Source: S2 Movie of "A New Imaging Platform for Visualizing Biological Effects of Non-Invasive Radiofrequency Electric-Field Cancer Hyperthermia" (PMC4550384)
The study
The authors fit a portable 13.56 MHz radiofrequency (RF) generator (0-200 W) to a confocal intravital microscope, so that tumors in living, anaesthetised mice can be imaged while RF heats them. Nude mice carry 4T1 mouse mammary tumors, surgically exposed under a skin flap.

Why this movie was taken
It follows the blood vessels of one tumor while RF power and tumor temperature are varied. Only the FITC channel is shown, in greyscale: FITC-dextran (about 70 kDa), injected into the blood, labels the vessels. Red blood cells are not stained. Left panel: a repeating loop of about 2 min recorded before RF, as control. Right panel: the full recording, about 25.6 min. Numbers above each panel are time (min:s), RF power (W) and temperature (°C). The bottom graph plots temperature (thick line) and RF power (thin line) against time; a vertical black line marks the current time. Scale bar 100 µm.

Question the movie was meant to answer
Does the tumor vasculature change during RF heating compared with before it, and if so how, when and at what temperature?

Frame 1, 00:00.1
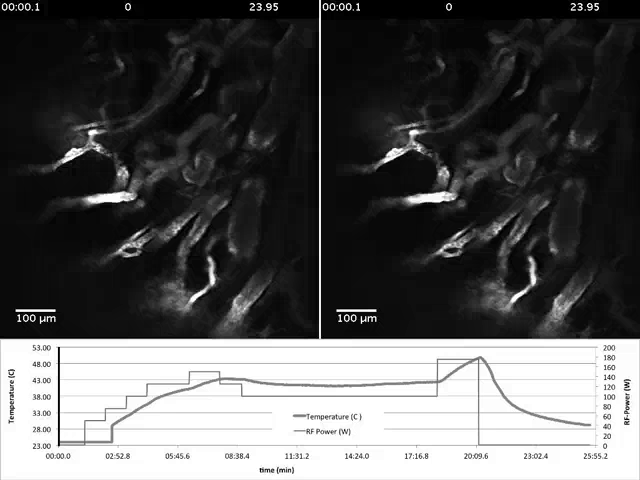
This is the blood supply of a living 4T1 mammary tumor. Endothelial tubes carry plasma and red cells, and the 70 kDa FITC-dextran marks the plasma, so the signal reports perfused lumen and, where it spreads outside the vessels, leakage. Unstained red cells displace dye, which probably explains the mottled lumens and the wide, dim vessels with brighter edges, where a plasma layer would surround a red-cell-rich core. Depth also affects brightness.

In other tumors, vessels are typically irregular, leaky and poorly covered by contractile mural cells, so flow depends strongly on pressure, blood viscosity and upstream arterioles. RF heating will test whether this network dilates, leaks, slows or shuts down, and at what temperature.

At 0 W the network is at its unheated baseline, and both panels match. The recorded 23.95 °C is far below body temperature, plausible for a tumor exposed in an anaesthetised mouse, so baseline flow may already be reduced. Dye fills tortuous, branching vessels from roughly 20 to 80 µm wide, including one branch that splits and rejoins around a small island. Most edges are sharp, so the dextran is largely retained; the haze beside the thin, bright lower vessel could be leaked dye or out-of-focus vessels. A single frame cannot show flow.

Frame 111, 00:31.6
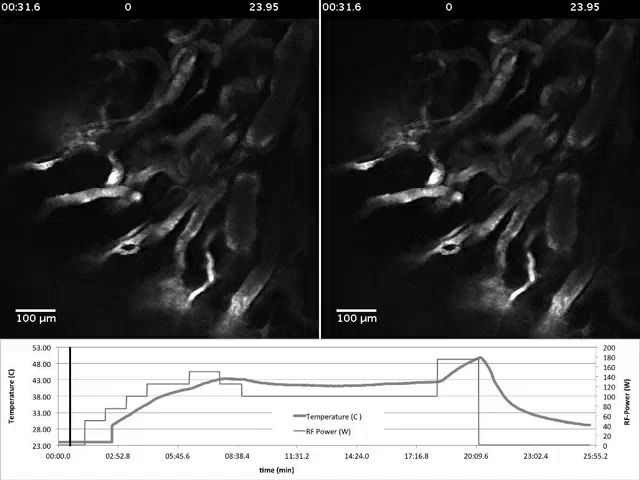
The unheated tumor is moving through the focal plane while its vessels stay essentially unchanged. RF is still off and the temperature is still 23.95 °C. The convoluted vessels in the upper and central tumor fade, reappear and seem to change their connections within seconds, then largely return to their starting appearance before shifting again. Vessels cannot remodel and restore themselves that fast, so the optical section is probably cutting them at different depths as the animal breathes. The forked vessel on the left, for example, appears as a smooth arch in one section and as broken pieces in another.

The lower vessels, including the one that splits around an island, keep their width and outline, perhaps because that tissue is better tethered or is scanned at a quieter point in the breath. The haze beside the thin, bright vessel does not visibly spread, so no rapid new leakage is evident there. A heating effect must therefore persist beyond these reversible swings, and the steadier lower vessels should be the most reliable to follow.

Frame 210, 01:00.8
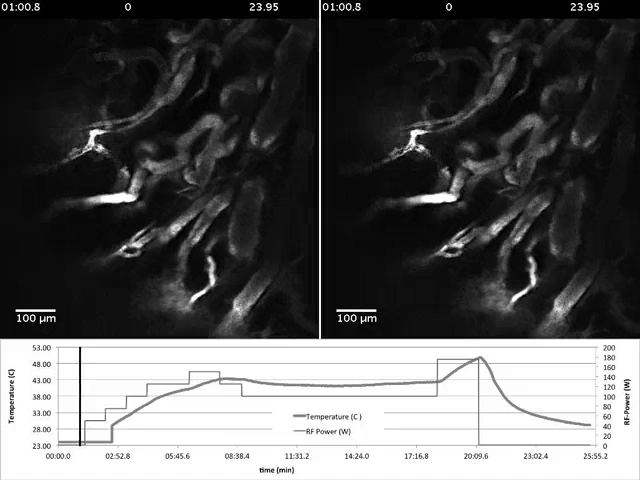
The tumor vasculature is still at its unheated baseline, with no lasting change in vessel width, dye filling or leakage. At 00:47.7 the upper and central vessels almost vanish while the left vessel reappears as an arch. About five seconds later the convoluted central vessel is back with the same bends, joined again to the bright left branch. A real loss of perfusion would be unlikely to spare the lower vessels and then reverse so exactly, which strengthens the case for tissue moving through the focal plane. Breathing remains the likely cause, though these widely spaced views cannot give its rhythm.

The lower vessels hold their outlines throughout, so the tissue probably tilts more than it lifts as a whole. The left branch brightens and dims with its position, so its brightness alone is a poor measure of plasma content. The haze by the thin lower vessel does not spread. The two panels match because the control loop comes from this same pre-RF period, so their agreement is not independent evidence of stability.

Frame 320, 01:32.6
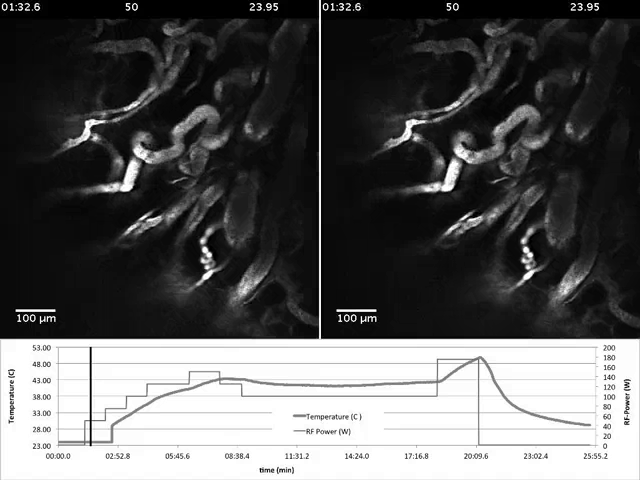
The tumor tissue shifts soon after RF comes on, but its vessels show no clear response to heating. Power reaches 50 W between 01:16.8 and 01:19.5. Between 01:21.9 and 01:24.6 the whole network jumps about 25-30 µm sideways, toward the upper vessels, and stays there. A second change follows between 01:29.9 and 01:32.6, when the convoluted central vessel becomes sharp and bright with the same bends and similar width, while upper branches reappear. Better focus explains this more simply than dilation or increased perfusion.

The lower vessels move too, so they are less dependable references than I suggested. The thin vessel, straight before, looks beaded from 01:24.6, probably because the section cuts a tight coil; red cells interrupting the plasma is an alternative. Its neighbouring haze vanishes within seconds, favouring out-of-focus signal over cleared leakage.

Refocusing, a stage movement or an RF-triggered movement could each cause the jump; a single breath would not leave the tissue displaced. The temperature still reads 23.95 °C, but the later vertical jump in the plot suggests this value may not be updating. The control panel also reads 50 W, so its loop is not entirely pre-RF.

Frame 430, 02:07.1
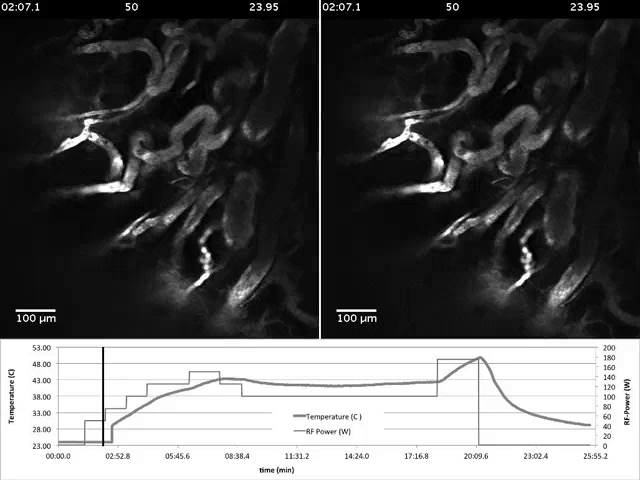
The tumor vessels show no lasting response to about 45 seconds at 50 W; they keep rocking through the focal plane from the displaced position. The left arch and the central convoluted vessel trade brightness. The central vessel is bright and the arch faint at 01:45.9 and 01:56.4, and the reverse holds at 01:51.3 and 02:07.1. Repeated reversals, with bends and widths preserved, fit two vessels at different depths in moving tissue better than flow being diverted between them. The sideways offset taken up by 01:24.6 persists throughout, so the tissue itself was displaced or the stage moved. The depth is still changing, though: at 02:07.1 the arch is bright again, much as at 01:27.2.

The beaded vessel keeps its beads in nearly the same places, which supports a tight coil over passing red cells. Its neighbouring haze strengthens again at 02:07.1, as expected for out-of-focus signal. Dark flecks in the central lumen are probably red cells displacing dye, but these views cannot give flow speed. The temperature still reads 23.95 °C, so actual warming remains uncertain.

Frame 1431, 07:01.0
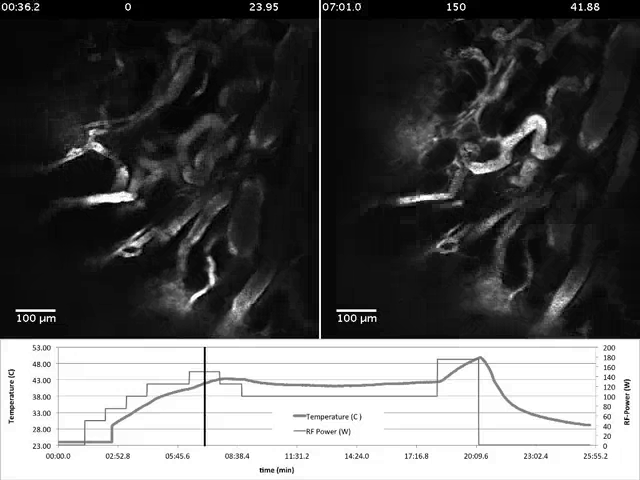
The tumor bed stays perfused as it warms to about 42 °C, but smaller vessels show the first plausible signs of a heat response. By 02:33.5 the section with the straight thin vessel and the island is back, although the sideways offset remains, so the earlier change of depth did not last. The thin lower vessel then dims, starting near 03:00 (30-33 °C) and falling to roughly half its earlier brightness by 04:00-05:20. It is dim both where it looks straight and where it looks beaded, so focus alone explains it poorly. Dye clearance is unlikely, because the central vessel is very bright from 06:26.5. Less plasma is probably entering, through narrowing, slower flow or more red cells.

The left arch stays bright until 06:23.9 (40.3 °C). Haze beside it roughly doubles between about 03:30 and 05:40 compared with similar sections before heating, and the deepest swings at 06:15.8 and 06:23.9 show bright haze with streaks fanning out from the vessel. Dextran leaking through warmed endothelium is plausible, though a diffuse layer coming into focus could look alike.

Between 06:23.9 and 06:26.5, a few seconds after the step to 150 W, the whole bed jumps to another section. The fork and arch are lost from view at once, and a fine mesh later appears there, so this is a change of plane rather than lost perfusion. The central vessel keeps its bends and its width of about 30 µm, giving no clear dilation. The plot's jump to about 29 °C supports a stale temperature reading earlier.

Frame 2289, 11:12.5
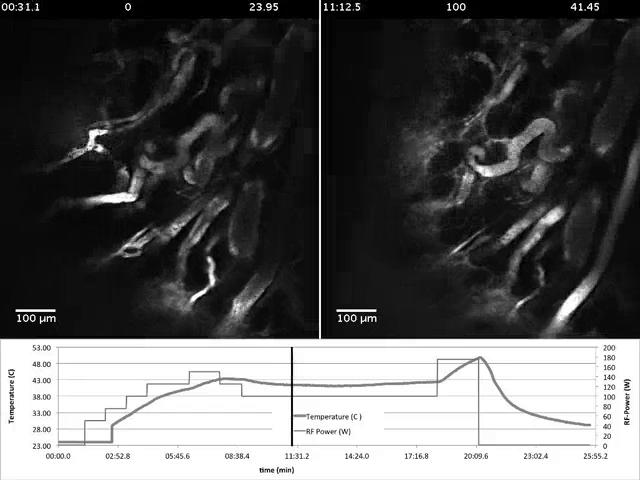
The tumor bed responds unevenly as it is held at about 41.5-43.4 °C (highest near 08:04): its left vessels show less and less plasma signal, whereas larger lower vessels come to show more. The left arch reappears by about 07:38, still fairly bright, but at 09:08.2, 09:53.1 and 10:40.7 it is only a dim lumen with streaky edges. The straight branch below it varies with the section; it is bright at 07:01.0, again near 08:02, and never more than dim after 09:08.2. Reduced plasma entry, through slowed flow or packed red cells, is possible. However, the bed drifts about 20 µm away from that side, and a mesh around dark rounded spaces now surrounds these vessels, so the section is probably also leaving them.

Haze around these vessels stays through both the shallower and deeper sections, which keeps dextran leakage plausible. In other tumors heat raises permeability, though out-of-focus signal could contribute.

The large lower-right vessel looks thin and dim from about 08:04 to 09:08.2, brightens by 09:40 and stays bright, as does one of its neighbours. Redirected flow is possible, but the changing visible length and outline suggest focal drift. The central vessel keeps its shape, about 26-31 µm wide, so no general shutdown or clear dilation is evident. The thin lower vessel remains dim.

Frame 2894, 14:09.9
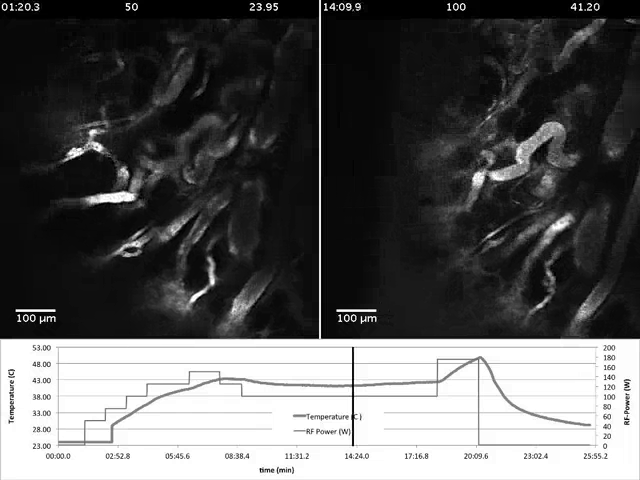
The tumor bed stays perfused through nearly three more minutes at about 41 °C, with no general shutdown. The central vessel keeps its bends, and whenever it is in focus it remains bright, so dye loss from the blood is limited. It now measures about 34-36 µm across, against 26-31 µm during the previous four minutes and about 30 µm before warming. Mild heat dilation is possible, but a section passing nearer the middle of the lumen would look the same. A brief different section at 12:53.2 shows very bright lumens below with dark flecks, probably red cells, so plenty of labelled plasma still fills part of the bed.

The large lower-right vessel dims by about 12:30 and stays dimmer, so its earlier brightening was not a lasting flow increase; focal drift or variable flow could explain it. The thin lower vessel is easier to see and more coiled from 13:25.0, suggesting a shifted section or slight refilling, though it is still no brighter than before heating.

The left vessels remain faint, although the straight branch brightens partly in some sections, such as 12:58.6 and 13:59.5. Reduced filling there stays possible but depends on depth. Their haze weakens, whereas leaked dextran should linger or build up, so I now give leakage less weight than at 11:12.5.

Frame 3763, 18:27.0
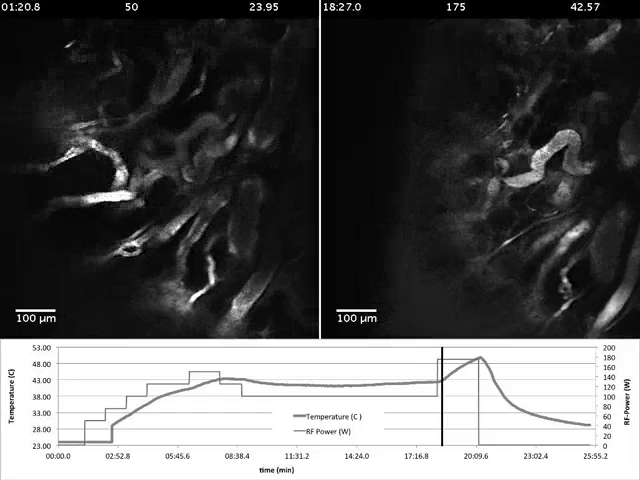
The tumor bed still carries labelled plasma as it creeps from 41.2 to 42.6 °C, and it shows no abrupt response to the step to 175 W, which began only about ten seconds earlier. The central vessel fades at 17:23.4 and 18:11.0, yet is bright again at 18:27.0 with the same bends and width, so focus explains the fading better than stasis. The tissue can also leave view altogether without losing its circulation: nearly every vessel vanishes at 17:33.8-17:36.5 and again near 17:49.9, and all the main ones are back within seconds. Between these losses, at 17:44.5, another depth shows fat-like spaces with an upper vessel and lower vessels brightly filled, but no clear central vessel. The central vessel ends about 40 µm further from the left vessels' side of the field, so the tissue has drifted.

The thin lower vessel appears as a tightly looped coil from about 14:39 and is bright until 17:39.2, then dims. This weakens my earlier suggestion of lasting reduced filling there; depth or intermittent flow could contribute. The left vessels stay faint, and the branch beside the central vessel has dimmed too, so reduced perfusion there remains plausible, though drift confounds it.

At 18:11.0 a dim mesh surrounds dark, rounded spaces, possibly fine capillaries or leaked dextran around cells, probably fat. Haze does not build steadily, so there is no clear new leakage. In another mouse mammary tumor, vascular volume likewise stayed unchanged during an hour near 43 °C, although it fell drastically hours later (PMC2010203).

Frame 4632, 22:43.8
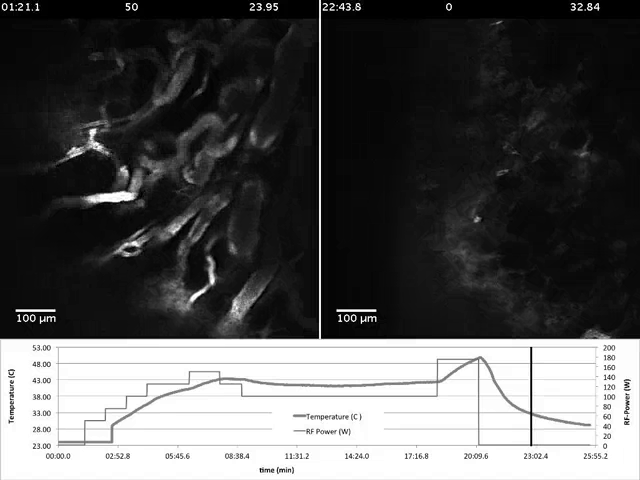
The tumor vessels deform and partly lose their plasma as the bed heats from about 46 to nearly 50 °C, while the tissue also slides away. The central vessel is still wide and bright at 18:53.5 (44.6 °C). From 19:14.6 (46.2 °C) its oblique limb is a strand about 16-19 µm wide, against about 34 µm before, and its right limb narrows from about 37 to about 18 µm by 19:41. Its lumen becomes granular and broken. Collapse with packed red cells or clots would look like this, though unstained cells cannot prove it and changing depth may exaggerate the narrowing. It was last seen at 19:57.1.

The lower vessels are still bright at 19:22.6 (46.8 °C) but almost empty by 19:59.5-20:07.5 (48.9-49.3 °C), in a section that matches one where they were bright at 17:44.5. The upper vessel in that same section, and one at the lower margin, remain filled. This selective loss is hard to explain by focus, and favours real but patchy shutdown. In other tumors, heat-damaged vessels leak, raise tissue pressure, stack red cells and coagulate (PMC6356970).

The tissue slides about 90 µm between 18:43 and 19:57, faster than before; heat contraction is a possible cause. RF stops by 20:18.2, near the 49.8 °C peak. The upper vessel stays bright until 20:55.3, then disappears by 20:57.7 with a jump of the whole section, so its loss is not evidence of shutdown. As the bed cools to 32.8 °C the original vessels do not return, and other depths show dim haze and, near 21:48, short very bright segments at the tissue edge.

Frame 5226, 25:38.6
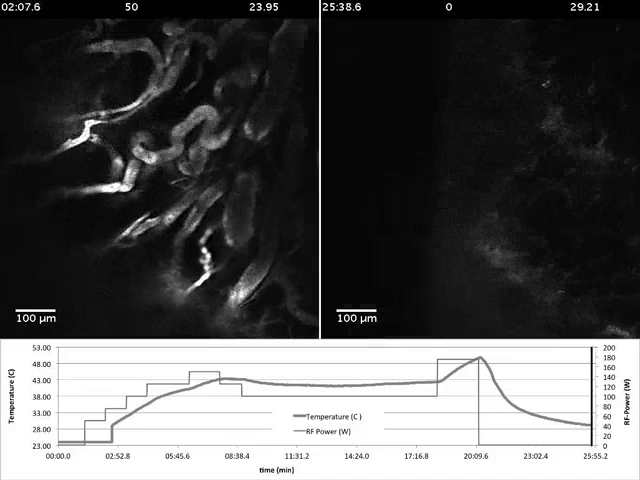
The tumor bed shows no recovery of its main vessels in the five minutes or so after RF stopped, even as it cools from 32.8 to 29.2 °C. Neither the central vessel nor the large lower vessels return in any section, but the original plane is not clearly recovered either, so this absence alone cannot show that they stay closed.

Some labelled plasma remains. Short, very bright segments, including a hook and an S-shaped bend, appear along the tissue edge at 23:44.8-23:52.8 and again at 24:27.0-24:32.3, as they did near 21:48. They come and go with the section, so they are lasting structures at another depth rather than passing reperfusion. They could be dye trapped in blocked vessels or stretches still perfused, and flow cannot be judged. A bright patch also persists at the lower margin. I would therefore not call this complete vascular collapse.

The dim mesh around rounded spaces persists faintly, and the dim haze band does not build up, giving no sign of progressive leakage.

Overall, the main vessels survived about 41-43 °C with only ambiguous dimming, then thinned or emptied between about 46 and 49 °C while some neighbours stayed filled. Shutdown of those vessels is probable, though the sliding tissue makes its final extent uncertain.

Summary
Endothelial vessels perfuse this 4T1 tumor, and 70 kDa dextran marks their plasma. A vessel's signal depends on perfusion, red-cell packing, leakage and depth. Before RF, tissue motion moves tortuous vessels reversibly through focus. Within about eight seconds of the step to 50 W, by 01:24.6, the bed jumps 25-30 µm sideways and keeps that offset, while its depth keeps changing. The control kymograph repeats this step in every loop.

Between about 03:00 and 05:40 (30-39 °C) the thin lower vessel dims to about half and haze beside the left arch roughly doubles. At 06:26.5 the bed jumps to another section and the arch leaves view. From then to 18:27.0, near 41-43 °C, the central vessel stays filled; its width is about 26-31 µm early in the hold and 34-36 µm later. The left vessels become faint, but the bed drifts steadily.

At 175 W the central vessel becomes thin, granular and broken from 19:14.6 (46.2 °C), and the lower vessels empty between 19:22.6 and 19:59.5 (46.8-48.9 °C). An upper vessel stays filled until the section jumps at 20:57.7. At 25:38.6 (29.21 °C) mostly dim haze remains.

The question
Yes at high temperature, with limits. The main network survives about 41-43 °C without general shutdown or progressive leakage. Mild widening of the central vessel, dimming of the left vessels and early leakage near 33-39 °C are possible but depend on section. A clearer change comes between about 46 and 49 °C: the central vessel narrows from about 34 to 16-19 µm and lower vessels lose their plasma, while neighbours in the same section stay filled. Patchy collapse, or stasis with packed red cells, is the likeliest reading. It begins before the 49.8 °C peak; the exact threshold is unresolved because depth changes. Tissue displacement alone explains the loss of the upper vessel and much of the emptiness after 20:57.7. In another mouse mammary tumor, vascular volume was unchanged during an hour near 43 °C but fell drastically hours later (PMC2010203). The temperature reading may be stale before its jump to about 29 °C. The control loop includes 50 W frames and replays old data, so it cannot control for time, dye clearance or drift.

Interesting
1. Neighbouring vessels seem to differ in heat sensitivity: near the peak the lower vessels empty while an upper vessel and one at the lower margin stay filled. Flow rates, which carry heat away, feeding arterioles, local temperature or wall support might differ. Confidence is moderate, because the sections match but only for one tumor. Repeated z-stacks with labelled red cells, mural-cell staining and local thermometry, alongside an unheated tumor, would test this.

2. Short bright segments at the tissue edge recur near 21:48, 23:47 and 24:29. Their shapes persist, so they could be plasma trapped between blockages, or surviving vessels. I am confident that they persist, not of their cause. A second, differently labelled dextran injected after heating would enter only perfused vessels; platelet and fibrin labels would reveal clots.

3. The tissue jumps within about eight seconds of the steps to 50 W and to 150 W, and slides fast during 175 W. RF might trigger muscle contraction, altered breathing, thermal expansion or heat shrinkage, but refocusing is equally plausible for the jumps. I am confident of the movements, not their cause. Repeated RF pulses at fixed focus, sham switching and respiratory recording would separate these.

